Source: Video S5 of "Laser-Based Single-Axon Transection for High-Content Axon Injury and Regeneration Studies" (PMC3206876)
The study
The authors aim a focused picosecond laser (1.064 µm, 6 ps pulses, about 5-7.5 nJ, 5 s exposure) at single axons of RGC-5 cells, a retinal neuronal cell line given a neuron-like shape with staurosporine (316 nM). They then follow axons and cell bodies (somas) by time-lapse and track soma movement.

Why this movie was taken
It is an example from a set of injured cells that the authors sorted by their response to the laser injury. One differentiated RGC-5 cell is filmed in a single panel by transmission bright-field microscopy at 37°C. The cell is unlabeled: there is no fluorescent marker, and grey levels are only transmitted-light contrast. The words "injury site" and an arrow in the first frame point to the targeted region. In the study each cell was imaged about every 5-10 min for up to 26 h; the exact interval and duration of this 79-frame movie are not stated. No clock or scale bar is visible in the first and last frames.

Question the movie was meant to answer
How do the axon and the cell body of this cell respond over time to the laser injury?

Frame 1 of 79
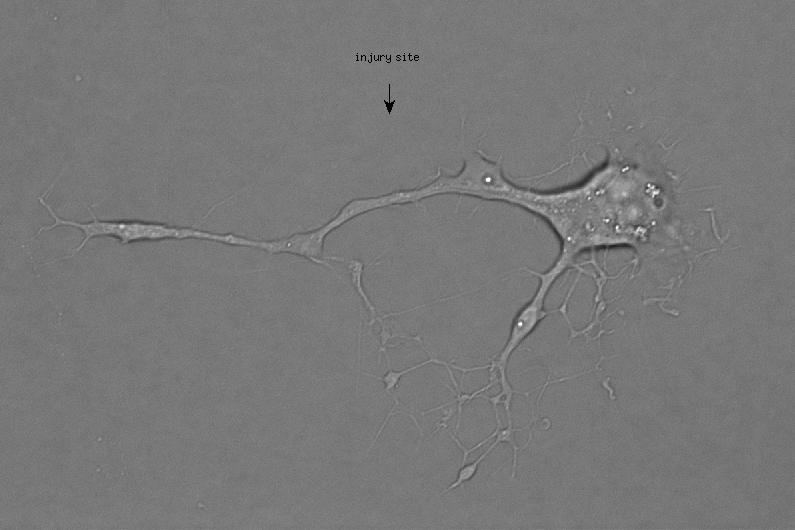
This RGC-5 cell is one tension-bearing unit: a soma that makes proteins and organelles, and long processes that depend on it for supply. RGC-5 cells later proved genetically identical to 661W, a mouse photoreceptor line (PMC3762563), so this is a neuron-like cell rather than a true ganglion cell. Staurosporine, a broad kinase inhibitor, stops these cells dividing and makes them extend processes; how it does so is still unclear (PMC4684327), and relaxed actomyosin contractility is only one possibility. The soma holds granules and refractile vesicles, probably lysosomes or lipid droplets, around a paler central area that is likely the nucleus. A thick axon-like process leaves it, gives off a side branch and ends in a swollen tip with fine filopodia. A second process breaks up into a web of thin, beaded neurites.

In neurons, microtubule motors carry cargo along such processes, while actomyosin pull is balanced by adhesion. Smooth concave edges between soma and processes suggest the same balance here, with fine fibres around the soma's far margin probably helping to anchor it.

The laser targets the axon between soma and branch point. Damage there could let in calcium, disrupt the cytoskeleton and shift the force balance, so both axon and soma may respond. For now the axon is continuous below the arrow, without a gap or obvious beading, and the soma is spread and attached. The frame either precedes injury or shows no visible damage yet.

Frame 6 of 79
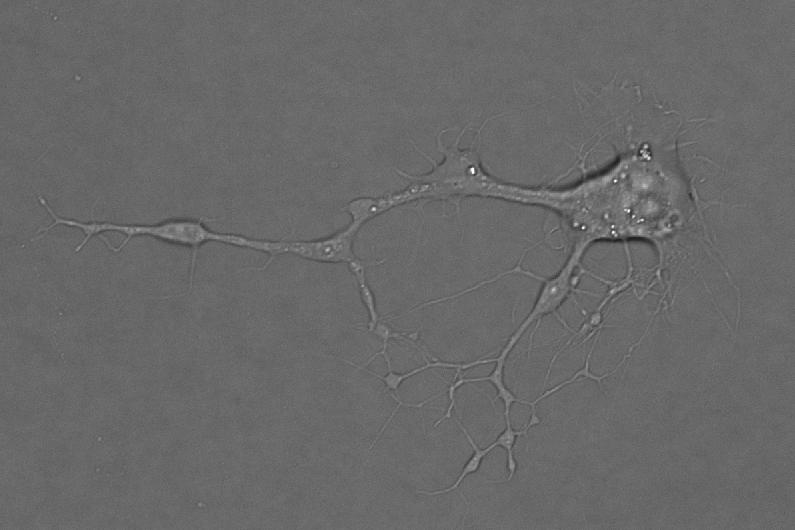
The cell remodels without losing its axon. The opening frames hold one image while the arrow travels to the axon, so the whole change appears in a single jump of unknown length, and these frames cannot show whether injury has already happened.

The soma has moved a little away from the target, while the axon's branch point and distal swelling sit closer to the soma and the far tip stays put. Background specks have not shifted, so these movements are real. The tip is therefore still attached, and the swelling probably reflects cytoplasm or organelles moving back along the shaft, although a new swelling could have formed instead.

At the target the shaft stays continuous and looks more granular, perhaps from organelles stalled by local damage, though ordinary transport could look the same. Around the soma and proximal axon, more fine filopodia-like fibres are visible, suggesting active actin and membrane remodelling. The soma stays spread with no blebbing, which argues against rapid lytic death.

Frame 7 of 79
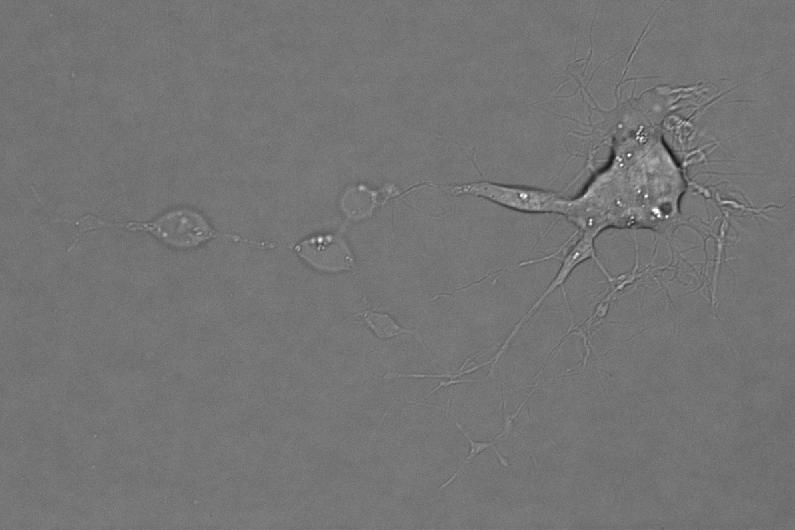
The axon has now failed beyond the proximal segment, while the soma side survives. The distal axon has broken into pale, swollen bodies at its former swelling, kink, branch point and side branch, joined in places by thin, beaded threads. The body at the kink lies just beyond the targeted spot and the stump just before it, so the break is where the laser was aimed. The bodies' low contrast suggests dilute, perhaps leaky cytoplasm; the study's authors label similar bubbles on a severed process, in a sister movie, as lost membrane integrity. In other injured axons, calcium entry can activate calpains that degrade the cytoskeleton (PMC4819409), but swellings can also form without a calcium change (PMC9494812), so that route is only a possibility here.

The proximal axon ends in a tapered, granule-containing stump that has probably sealed, since the soma keeps its sharp edges and organelles. A fine strand still runs from it toward the remnants, so membrane separation may be incomplete, but shaft continuity is lost.

The soma has moved roughly a fifth of its width, upward and away from the injury, and has reshaped, with concave, taut-looking margins and a thin, filopodia-rich extension on its upper side. The second process keeps its trunk but has lost much of its distal web, so remodelling extends beyond the axon. The single jump hides the order of events.

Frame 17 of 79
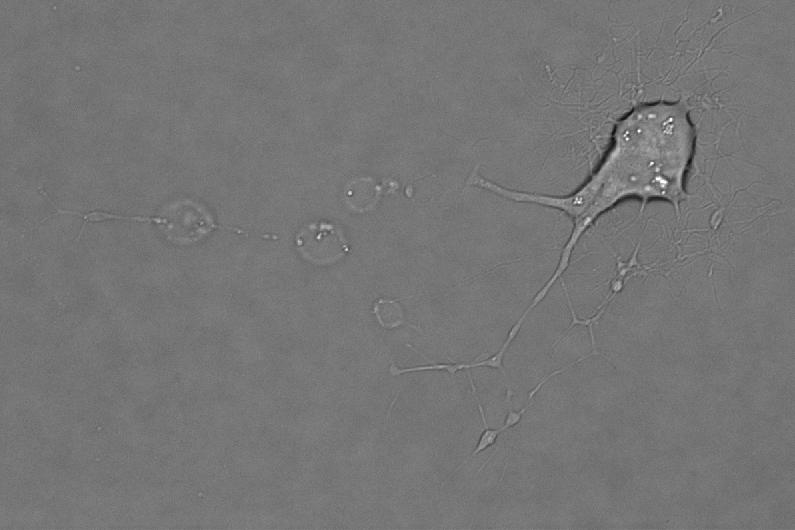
The surviving half of the cell is consolidating while the severed axon degenerates. The fine strand to the distal axon disappears early, so separation now looks complete. The remnants round into pale bodies with granules at their rims, which fits lost cytoskeletal support and osmotic swelling.

The stump's flared tip stays nearly in place, probably still adherent, while its shaft slims and its granules shift toward the soma. Cytoplasm and organelles are thus probably draining back, by retrograde transport or cortical contraction, and there is no clear regrowth.

The soma withdraws its thin upper extension and becomes compact and smooth-edged. Late in the interval its lower margin, on the second process's side, detaches and lifts, leaving short, taut strands that look like retraction fibres. Actomyosin tension probably now outweighs weakened adhesion there, and the soma's centre moves a little upward and slightly further from the injury. The second process loses side branches, while its trunk straightens and thickens somewhat, consistent with carrying more load. The soma keeps its organelles without blebbing, so this looks like contraction in a living cell.

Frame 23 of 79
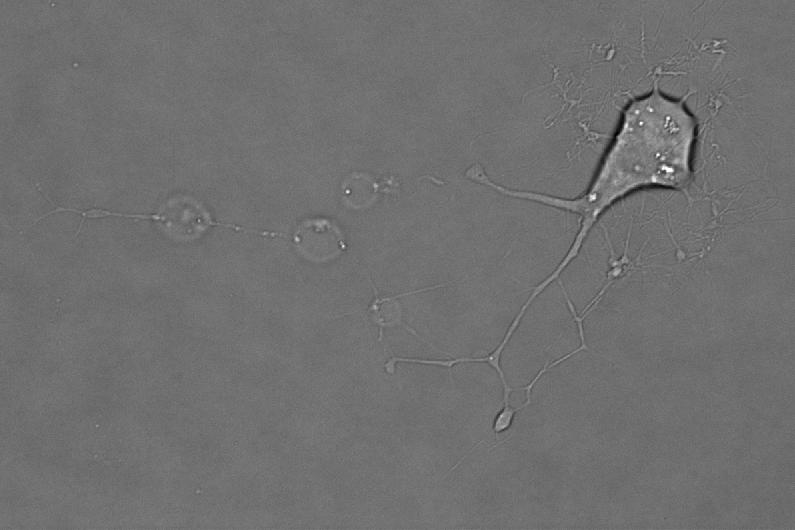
The soma keeps rounding and creeps away from the injury, while its remaining processes stay anchored; its outline area barely changes, so this is reshaping and travel rather than clear shrinkage. Its left flank moves inward and the axon base shifts away from the stump tip, which barely moves relative to the background, so the stump is being drawn longer by soma movement rather than by regrowth. The tip rounds from a flare into a small bulb, possibly a retraction bulb holding cytoplasm or membrane, though an early growth-cone-like ending cannot be excluded.

The upper margin now bows inward between a few pointed attachments, suggesting that actomyosin tension is concentrating on fewer adhesions. The surrounding fine fibres thin out and gather into short, clumped fragments, probably collapsed filopodia or shed retraction fibres. The second process keeps its trunk and branch point, but two of its distal swellings draw together into one, so its periphery is still simplifying.

Among the severed remnants, one round body shrinks and leaves straight radiating strands, which fits deflation around residual adhesions; the larger bodies change little.

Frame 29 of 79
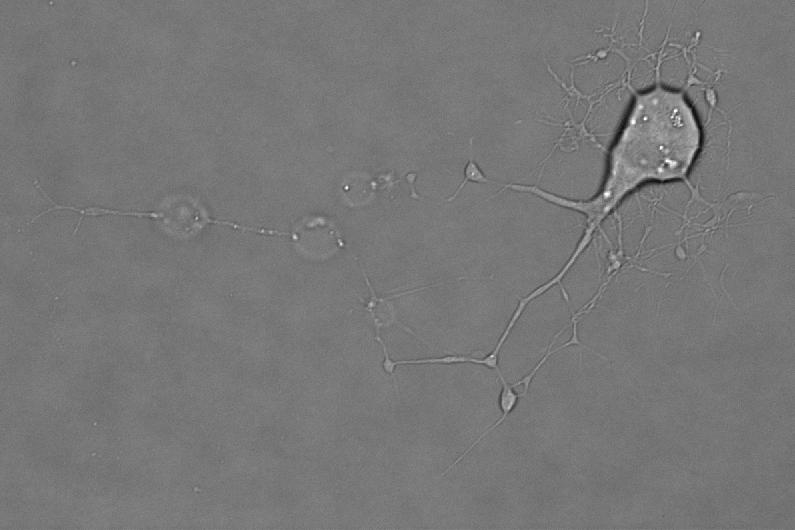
The soma rounds up and narrows at its neck, shifting slightly further from the injury, while its organelles and sharp edges persist. Contractile tension probably still dominates in a living cell. The stump's tip holds its place with short filopodia-like spikes, but the shaft behind it thins to a thread, most sharply at the end of the interval. Cytoplasm is therefore probably draining toward the soma past an adherent tip, with no net regrowth.

The fine fibres around the soma now form branched, beaded strands joined to its pointed corners, and a new small varicosity beside the upper flank changes from round to spindle-shaped. This corrects my earlier reading of them as mostly collapsed or shed: many are live and remodelling, although sharper focus exaggerates the gain.

The second process develops a bend in its trunk, suggesting uneven tension around a local attachment, and its distal swelling moves toward the branch point, trailing a thread. A fine strand now links its other tip to the shrunken remnant, either a new filopodium or an older fibre. The larger remnants barely change.

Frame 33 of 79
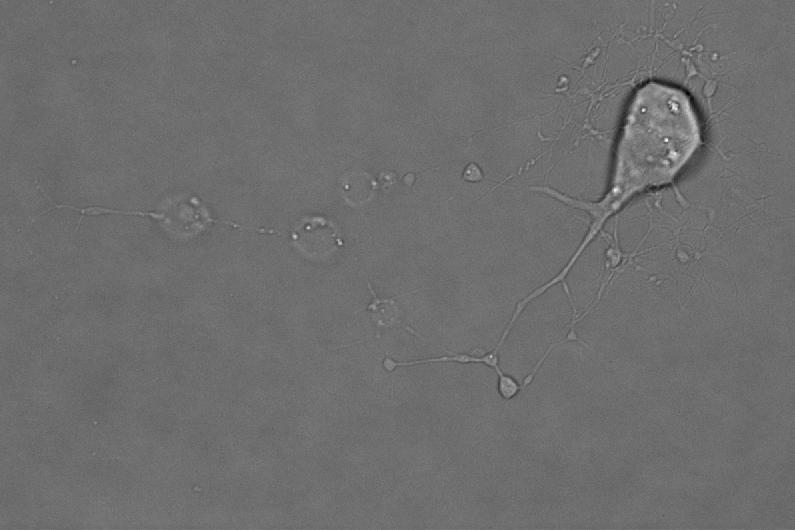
The cell is giving up its peripheral anchors, and the soma is rounding into a teardrop. The pointed attachments along its upper margin disappear and that edge turns smoothly convex, while its lower flank straightens from a concave curve and the process at that corner thins. Cortical tension probably now meets less resistance from adhesion. The soma keeps its granules without blebbing, arguing against lysis.

The stump's shaft shortens toward the soma, and the thread to its bulb fades. The bulb loses its spikes and stays behind as a compact, apparently isolated body, so my early growth-cone alternative looks unlikely; a hair-thin link could still escape detection.

The second process withdraws its long trailing fibre, and its distal swelling rounds up and moves toward the branch point. Its strand to the severed remnant also disappears.

Around the soma, fine fibres become sparser and their varicosities rounder, and a beaded string appears near the stump. This suggests that many fibres are now retracting or fragmenting, although slight defocus exaggerates the loss. The large remnants persist little changed.

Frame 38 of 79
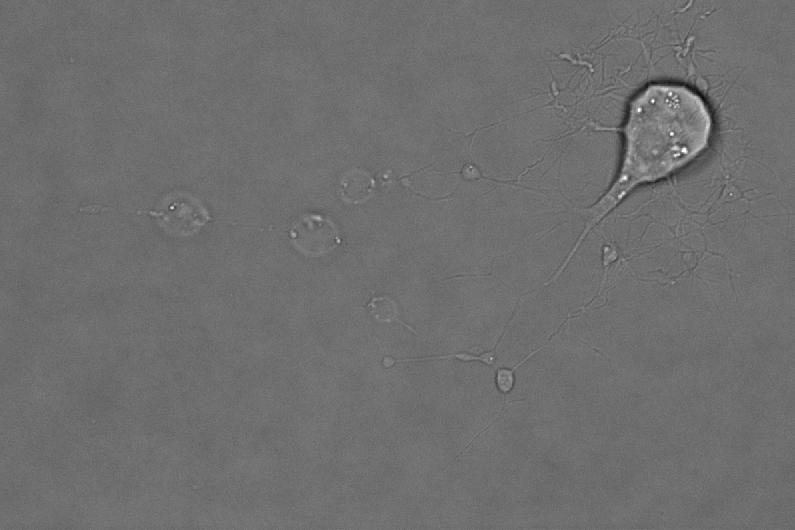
The soma is now pulling in its two main processes, mostly in one step at the end of the interval. Until then the axon stump and the second process's trunk change little. Then the stump disappears into the neck, and the trunk tapers to a thread before reaching its branch point. Granules extend along the neck, which probably receives cytoplasm returning from both processes. The soma rounds further and shifts slightly from the injury, as expected if cortical tension is winning over adhesion. An unrecorded time gap could also make this look sudden.

The second process's distal swellings stay put, so they are probably still adherent but poorly supplied. The soma still makes protrusions: a spike forms on its left flank, thickens and straightens, perhaps as a tensed filopodium or retraction fibre.

A fine strand again links the stump's old bulb toward the neck, so calling it isolated was premature. The wider fibre web looks denser at the end, but a focus shift probably contributes, and likewise to fading of the severed axon's threads.

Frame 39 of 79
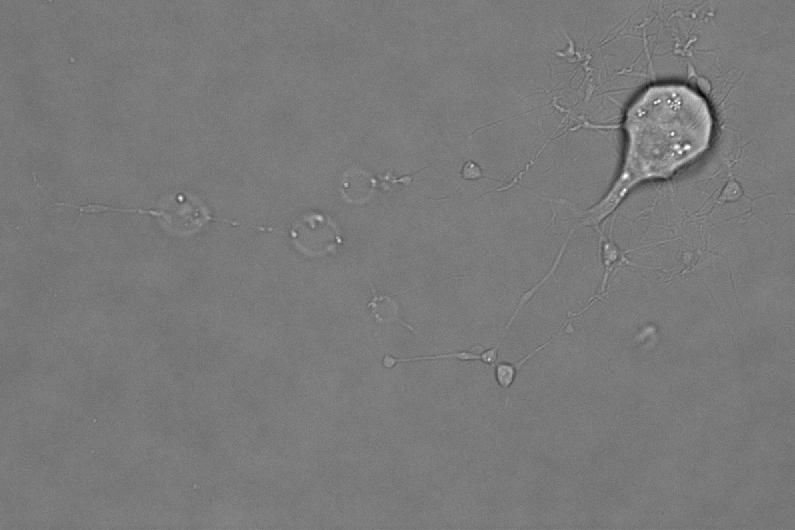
The cell is thinning its last major connection, the trunk of the second process, right where it leaves the neck. The trunk joined the neck as a tapered cord; now it leaves as a faint, narrow strand and carries a small spindle-shaped swelling further out. My earlier picture of cytoplasm returning to the soma needs adjusting: some has probably stayed in the trunk or moved outward and gathered into this bead. Tension on a thinning membrane tube can cause such beading, as can local cytoskeletal loss. The strand still reaches toward the distal swellings, so complete separation is not shown.

The neck ends in splayed fine fibres, probably residual adhesions, and the soma hardly moves. Its granules rearrange, which fits a living cell. The left-flank spike now has a clearer, branched end, and nearby varicosities become more angular with fine strands at their corners. Tension and remodelling probably persist in this web, though sharper focus exaggerates the gain. The large axonal remnants barely change.

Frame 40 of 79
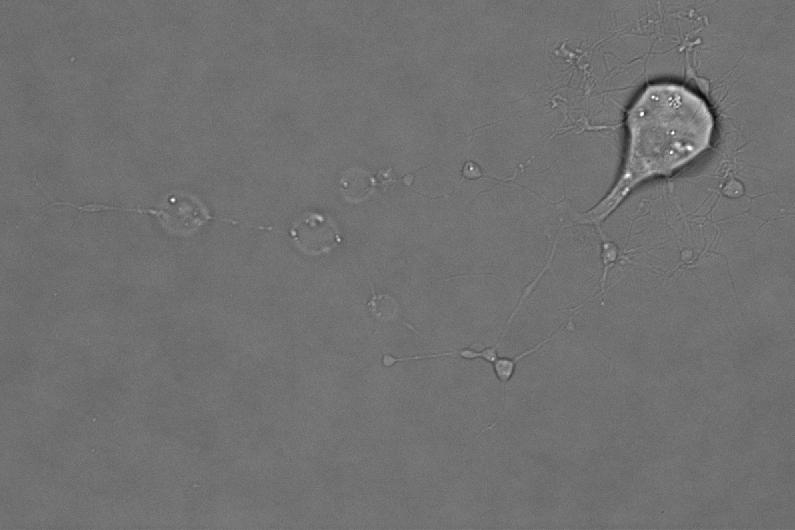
The soma holds its position and keeps most of its links, so this short step is mainly a readjustment of the second process. Its two larger distal swellings draw together until they touch, which suggests that tension along the process, or between the swellings, is still shifting cytoplasm and membrane. Its trunk keeps the spindle-shaped bead, fades near the neck and curves sideways to the neck's splayed end, so a thin link probably persists.

On the injury side, the beaded string between the left-flank spike and the stump's old bulb shows only in pieces, and the varicosity below the neck shows only a short tail ending in a dot where it had a long beaded trail. Thin membrane tubes that lose cytoskeletal support can break this way, but the remaining pieces lie on the old paths while finer branched fibres below the soma become clearer, so a change of focus is at least as likely as real breakage.

The varicosity beside the soma's upper flank turns from round to angular, and the soma's lower margin becomes straighter and more sharply cornered, so local anchors probably still resist contraction. Granules regroup within an intact soma; the large axonal remnants barely change.

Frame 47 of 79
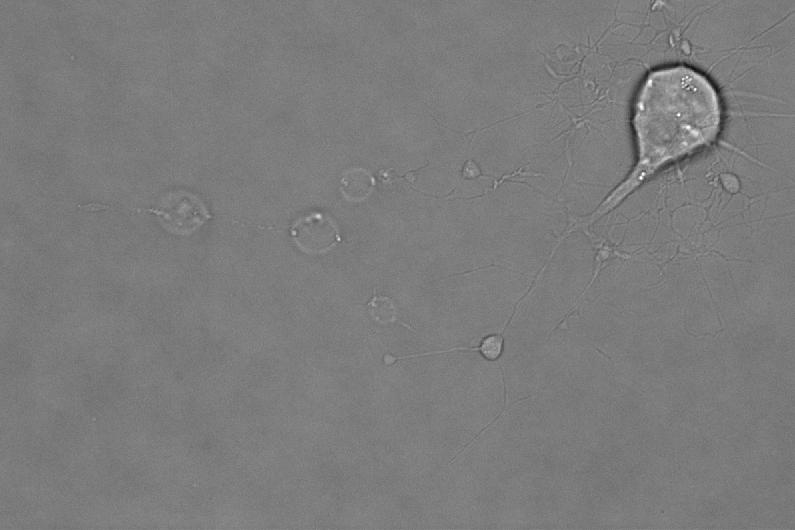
The soma resumes its creep away from the injury while staying tethered by its neck. The body shifts steadily toward its far side and the neck's flared end stays nearly in place, so the neck slims, probably stretched between an adherent tip and a contractile soma.

Late in the interval, long straight spikes radiate from the far flank. As that flank is advancing, they are more likely filopodia than retraction fibres, although refocusing may have revealed older ones. The left-flank spike meanwhile thins and loses its clear connection to the soma, perhaps releasing resistance on the injury side.

The second process's distal swellings merge early into one rounded body. Its trunk loses the spindle-shaped bead but remains a thin strand reaching the neck, so it probably did not separate, and the bead's cytoplasm redistributed.

Around the soma, several varicosities flatten into finely branched, looped networks, suggesting spreading membrane as well as retraction; focus may exaggerate this. The large axonal remnants persist.

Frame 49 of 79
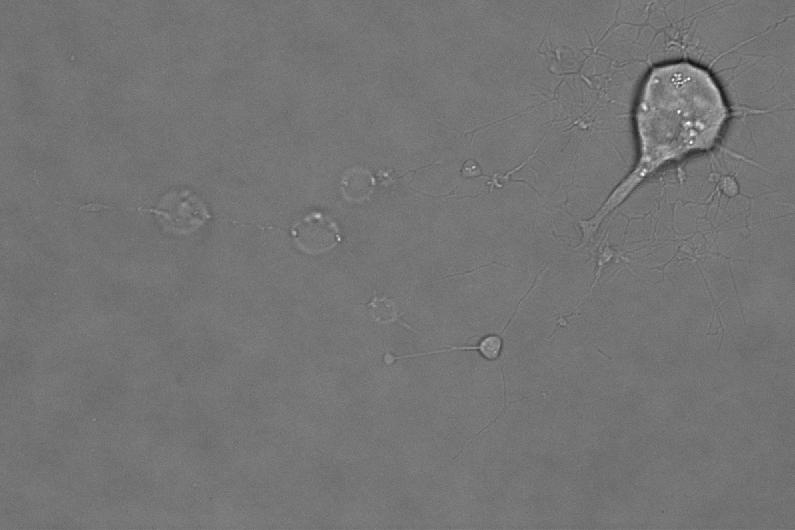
The second process probably now separates from the soma. Its trunk first thickens into a tapered cord just beyond the neck, suggesting that cytoplasm briefly entered or gathered there. That segment then disappears, leaving a gap between the neck's forked end and a faint strand still reaching toward the distal swelling. The proximal cytoplasm probably drained back after the tube pinched or broke, although an invisibly thin link could remain. Neither the neck tip nor the distal swelling recoils noticeably, so local adhesions probably hold both ends.

Meanwhile the soma broadens away from the injury. Its far flank advances into a pointed corner where a straight spike becomes a thicker, forked extension, consistent with new adhesion and traction on that side. This shift from rounding toward an angular outline suggests renewed spreading under tension, not just contraction. Granules rearrange within a sharp-edged, unblebbed body, as expected of a living cell, while the large axonal remnants barely change.

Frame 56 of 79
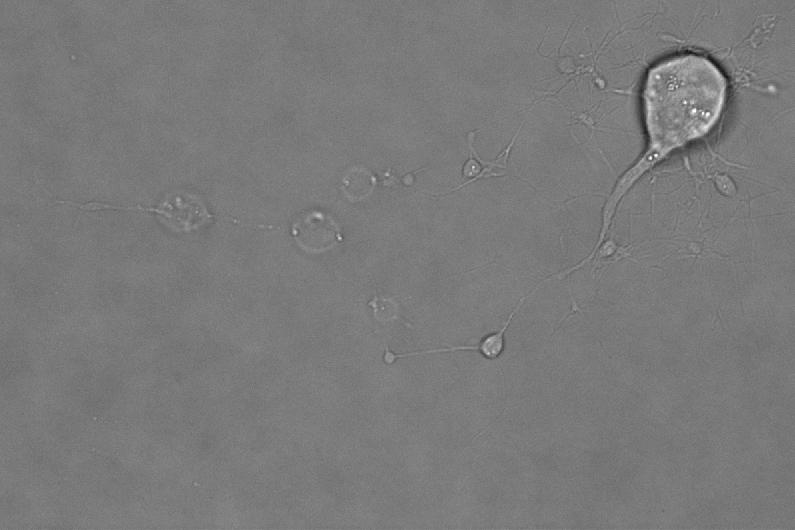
The cell re-extends its second process along the old path, so last note's probable separation was either incomplete or has been reversed. The neck's forked end narrows, lengthens step by step past the neighbouring varicosity, and continues as a tapering cord toward the distal swelling. That swelling changes from round to a teardrop pointing at the cord, suggesting renewed tension or cytoplasmic continuity. Cytoplasm and microtubules probably refill a surviving thin tube, or a new tip follows the residual strand. The soma's small retreat cannot explain this by stretching alone, because the leading end itself advances toward the swelling.

Meanwhile the soma loses its pointed far corner and rounds up again, so the spreading there was temporary. Its flanks still form links: one spike ends in a small bulb on the injury side, and another branches below to reach a varicosity, which elongates. Contraction of the body and protrusion at its edges thus coexist in a living cell. The large axonal remnants barely change, and the severed axon itself shows no regrowth.

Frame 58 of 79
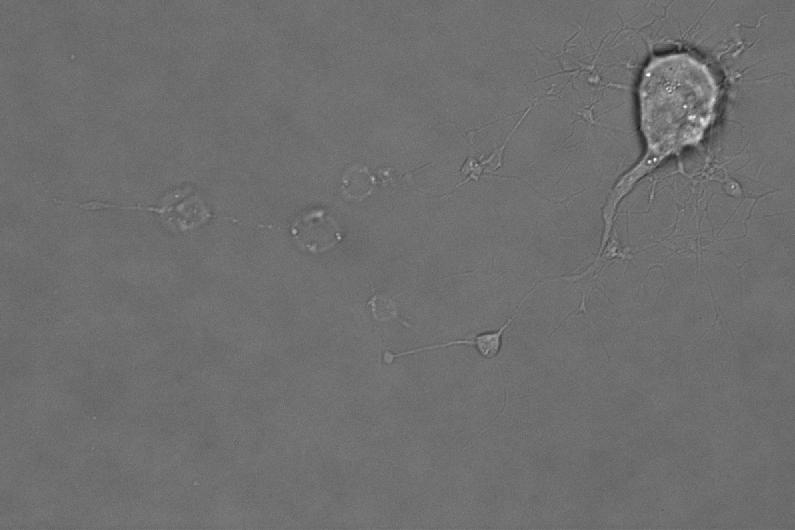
The cell keeps its second process but stops thickening it: the tube beyond the neighbouring varicosity gives up its smooth, tapering form. It first bows sideways, then becomes a short flattened wedge continuing as a faint strand, while its proximal trunk stays thick. Local slack, sideways adhesion and spreading membrane probably all contribute. The distal swelling takes on a more angular outline, so it is probably still under tension, but this does not prove cytoplasmic continuity.

The soma shifts slightly back toward the injury side as its far flank draws in, mostly at the end of the interval. This small reversal suggests a changing balance of anchors rather than steady retreat.

Several surrounding varicosities flatten into branched networks, including the one beside the trunk, and the stump's old bulb becomes angular. The varicosity below the soma moves outward along a finely looped link. Membrane spreading and traction probably persist here, although focus closer to the substrate exaggerates the fibres. The large axonal remnants persist, without axonal regrowth.

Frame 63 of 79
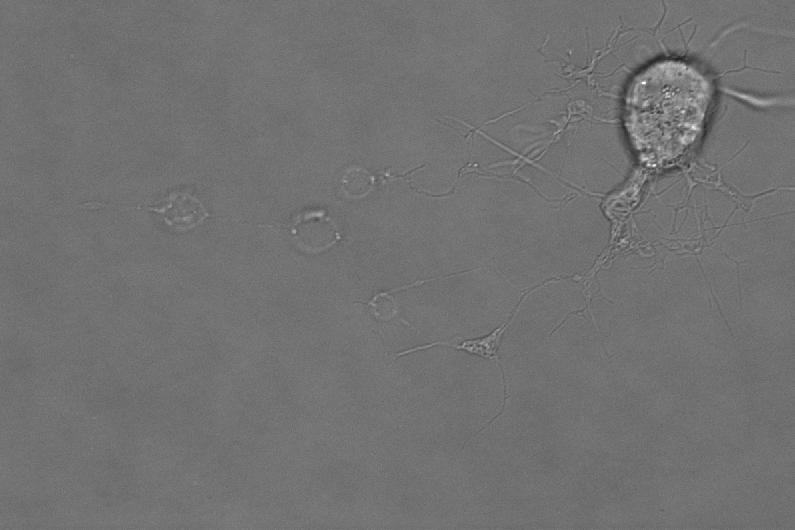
The cell turns from withdrawal to vigorous protrusion, and its soma moves back toward the injury. A cord from the soma's lower margin joins the trunk of the second process, then merges with it as the trunk shortens into a looped, swollen neck, probably through contraction and membrane folding. From this junction a short spike appears, then a long straight process toward the injury side, which briefly thickens and thins again. This may be a new sprout rather than regrowth of the old stump, although contact with an existing fibre is possible.

With its last reversal included, the soma has now given up about a third of the distance it had gained since the axon was severed, and it becomes more oval along the line of the neck. The shortening neck is probably pulling it, so the earlier retreat was not a fixed course.

A continuous strand again links the trunk to the distal swelling, which spreads into a granular triangle and sends out a fine new branch. That strengthens the case that this outpost is living and under tension. The stump's old bulb breaks up, leaving two bright granules in place, as a beaded, looped mass shifts toward the soma.

An out-of-focus thick process swings beside the far flank, probably above the substrate; its owner is unclear. The soma's coarser granularity may be partly focus, and the axonal remnants persist.

